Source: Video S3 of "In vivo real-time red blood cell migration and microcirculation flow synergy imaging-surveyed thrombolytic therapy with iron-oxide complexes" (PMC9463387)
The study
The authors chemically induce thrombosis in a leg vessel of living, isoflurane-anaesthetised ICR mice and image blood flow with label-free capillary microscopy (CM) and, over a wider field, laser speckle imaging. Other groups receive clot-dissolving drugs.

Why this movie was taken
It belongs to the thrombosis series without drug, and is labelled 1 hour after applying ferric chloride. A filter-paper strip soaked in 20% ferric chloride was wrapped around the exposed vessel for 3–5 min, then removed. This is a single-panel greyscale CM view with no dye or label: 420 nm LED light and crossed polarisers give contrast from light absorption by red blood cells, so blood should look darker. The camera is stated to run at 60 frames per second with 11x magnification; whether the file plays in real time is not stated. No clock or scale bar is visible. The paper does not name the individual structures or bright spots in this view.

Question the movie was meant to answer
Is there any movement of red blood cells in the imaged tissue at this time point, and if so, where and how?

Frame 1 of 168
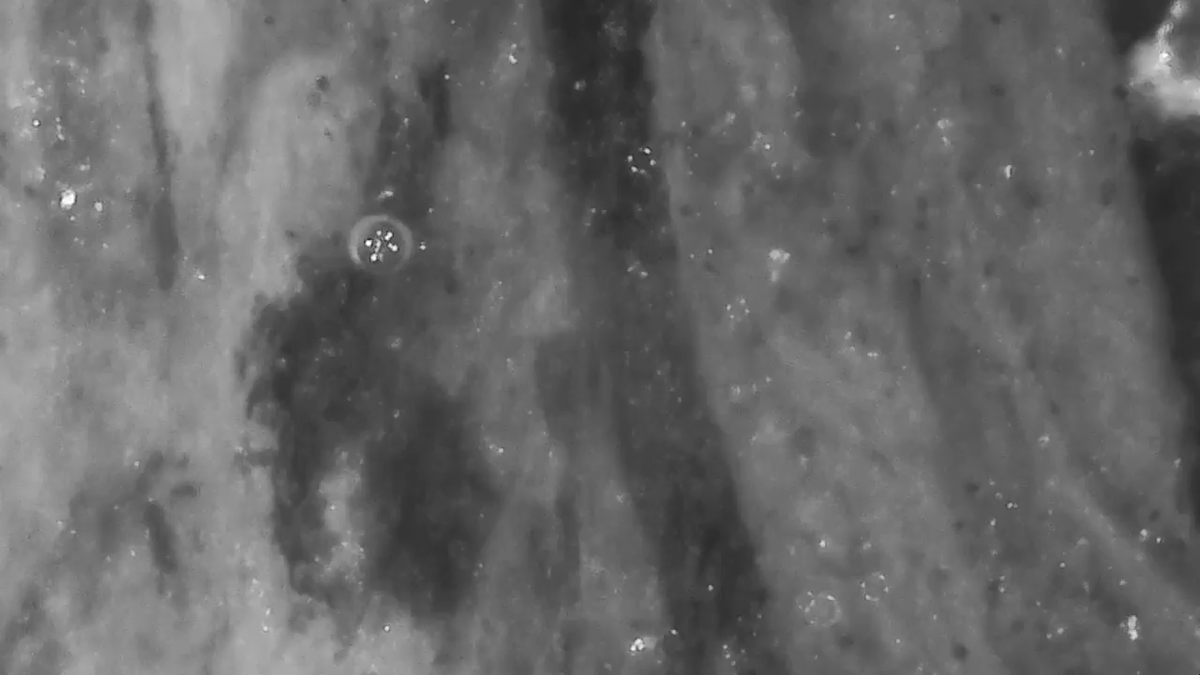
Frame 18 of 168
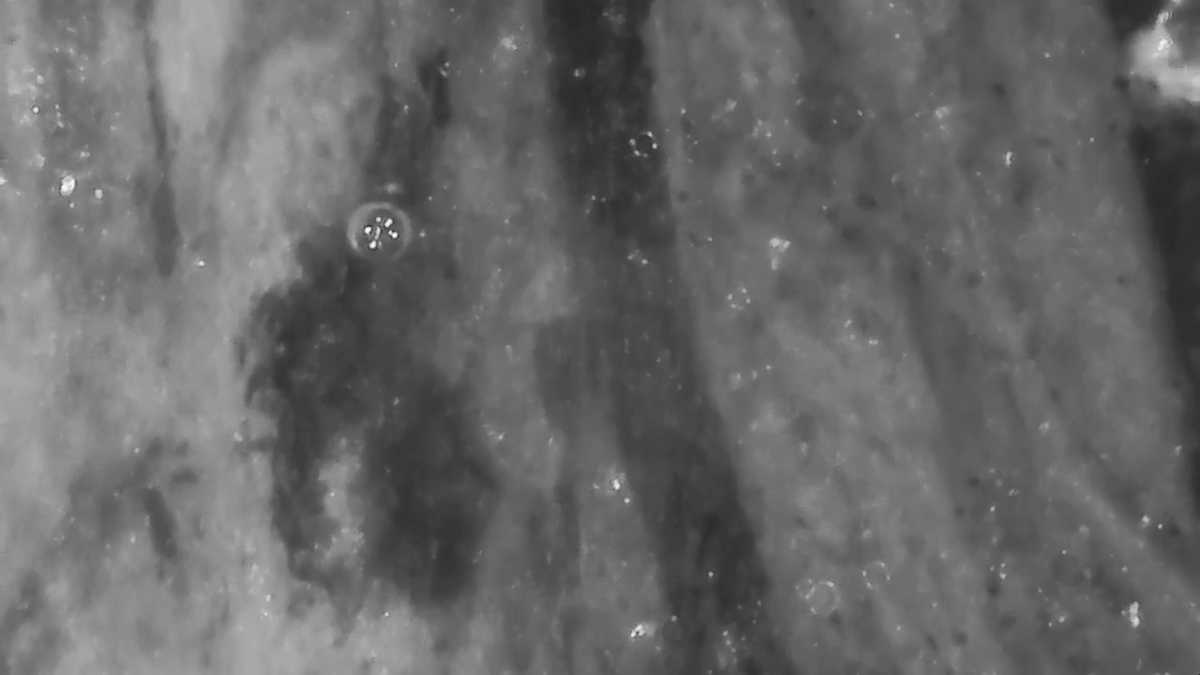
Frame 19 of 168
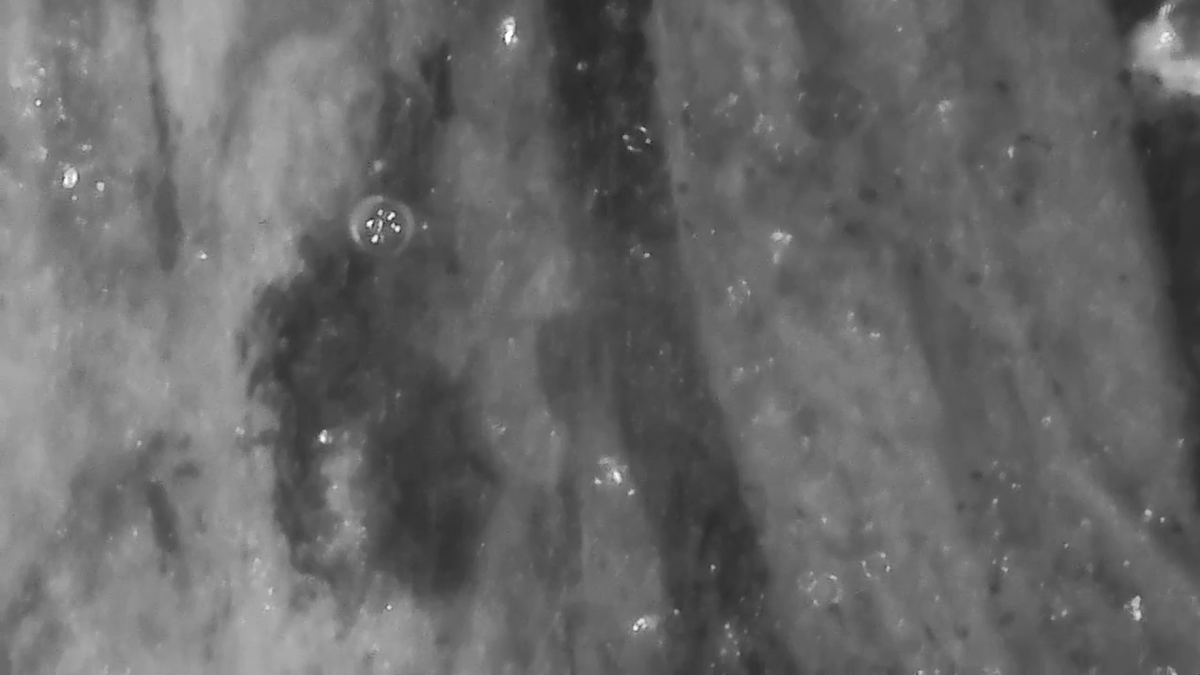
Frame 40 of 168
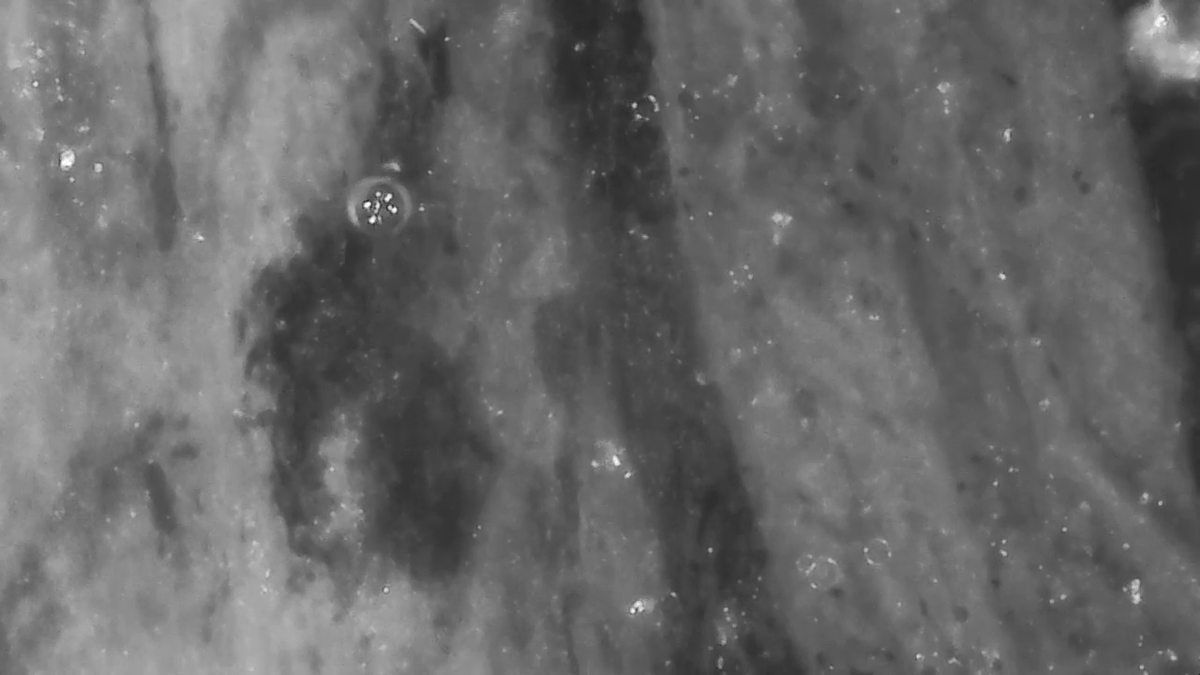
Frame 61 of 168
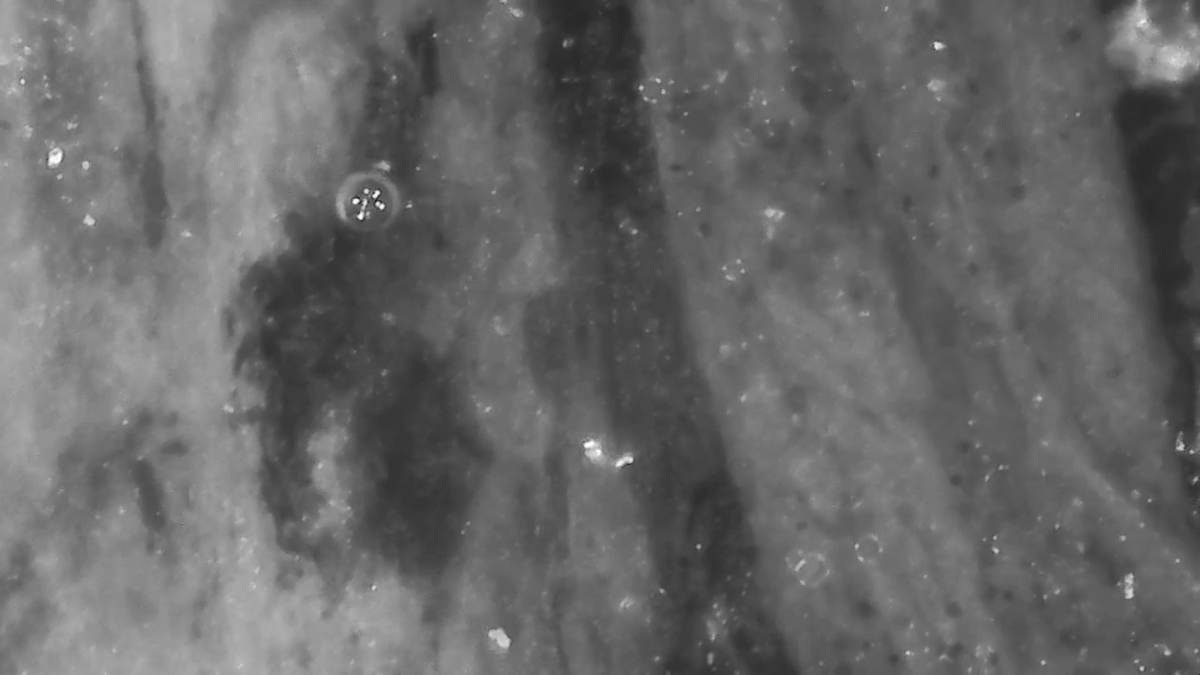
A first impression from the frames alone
Cell-sized bodies share stop, go and reversal across separate tissues while vessel blood looks still. Seen: bodies on both sides of the main vessel mostly advance together and reverse together around frames 52-61, 91-102 and 112-124, with no visible wall or dark column around them. In the quiet stretch at frames 107-124 limb motion cannot account for it. Inference: a continuous film of fluid outside the vessels carries them, so counting moving dark bodies would report the film and not perfusion. Similar bodies move in the recording before ferric chloride, so they need not report thrombosis or its treatment.

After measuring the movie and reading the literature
Loose blood cells may slosh outside clotted vessels
One hour after a mouse leg vessel was clotted, small dark bodies on nine of ten traced paths moved forward, paused and reversed together across separate tissues, which most likely means loose cells in liquid outside the vessels and not returning blood flow, although no rinsing, dye or depth test exists to prove it.

What cannot be tested comes first. These files hold no rinse, plasma dye, depth stack or recording after death, so the place of the moving bodies is inferred.

What is seen is shared motion. With tissue motion removed, dark bodies fan over pale tissue, patch margin and muscle, without visible walls. In frames 106-130, nine of ten hand-traced paths on both sides of the vessel go forward, pause, jump back at 114-115, creep back and jump forward at 125-126. All 36 pairs are positive, mean 0.63, against at most 0.20 for shifted controls. Tissue moves at most 1 px per frame, bodies up to about 20.

Several results limit this. The tenth path runs opposite to eight of the nine. Sharing is significant in three of four windows, but not in frames 84-106 (0.09). In frames 43-66 only four of six paths still hold bodies at the reversal. An earlier tracker gave no consistent left-right agreement. Vessel stillness is not established: clipped texture matches muscle, but unclipped texture falls to 0.71 and no flowing vessel served as control. Bodies measure somewhat small for red cells.

Of five other movies, two show such groups. At 2 h, five paths reverse together (0.62; one path weak). Before ferric chloride, bodies drift one way as a raft over muscle, judged by eye. The still windows at 10 min, 6 h and 12 h show no groups, though the last 12 h window holds two isolated moving bodies.

The Methods describe saline washing, glycerol and a quartz plate. Loose cells in such a liquid layer is my preferred cause, at about 80%. Sloshing in a blocked capillary bed, about 13%, would also reverse together; changing tracks and the drift before clotting argue against it, but route repeatability was not measured. What drives the motion is unknown.

The paper reports 'some RBCs migration' at 1 h and 2 h and suggests vascular regulation; those are the two post-clot times with moving groups. This weakens that suggestion. It does not overturn the paper's blocked-flow result: Fig. 3d gives a lower speed at 1 h than at 10 min, so the plot does not appear to count these bodies.

The nearest paper opened already warns of fluid between lens and exposed tissue. What remains new is the measured shared reversal in two movies of one series: a useful caution, not new biology.

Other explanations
1. Sloshing inside a connected, blocked capillary bed (about 13%). For: a common pressure swing also reverses capillaries together, so shared motion alone does not exclude it. Against: broad fans that look different between windows (by eye) and a raft-like drift before the clot. Needs a plasma dye or a measured test of repeated routes; neither was done.
2. Limb motion or registration error (about 2%). Against: tissue steps at most 1.0 px and correlation 0.14; control paths mostly zero, with a few spurious steps.
3. Lymphatic or interstitial carriage (about 3%). Not directly tested; shared motion over separate tissues argues against it.
4. Debris and not red cells in the same layer (within the main explanation). Not excluded; the measured width is small for a red cell.
5. Recovered perfusion through vascular regulation, the authors' suggestion (about 2% for these bodies). Against: motion reverses and most tracks lie outside visible vessels. Slow flow inside the large vessel is not excluded, since unclipped texture falls to 0.71.

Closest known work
Nearest opened: PMC7542984 (passages), SDF imaging of exposed brain; it advises limiting CSF or saline between cortex and lens and shows slight haemorrhage altering contrast. Same: liquid and loose blood on an exposed surface spoil this kind of imaging. Different: no moving cells read as flow.
PMC6629784 (passages): artefacts from saliva, air bubbles and pressure should be avoided. Same: surface liquid as a nuisance. Different: visibility, not false flow.
PMC9463387 (source, opened): reports the migration, assigns it to vascular regulation.
PMC4116643 (ferric chloride model): not opened.
Left as new: the shared advance and reversal measured in S3 and S4, which offers another reading of the reported migration. Six searches found no equal; the index covers open titles and abstracts only.

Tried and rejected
Nearest-neighbour tracking failed on large steps and mixed in static residue; left-right r was -0.26, -0.23 and 0.55 in three windows. Path kymographs replaced it after that result. Tile image-velocity returned many zeros where bodies are few, though it shared the backward jump at 114 in five of six tiles within one frame (the sixth jumped at 113). One registration call crashed, one returned nothing. Speed in mm/s is not claimed, because playback rate and pixel size are not stated for the file. A dark column at x about 150 in S1 shows a brief signal that may be a real vessel. S1 synchrony and the second S4 window were seen but not tested statistically.

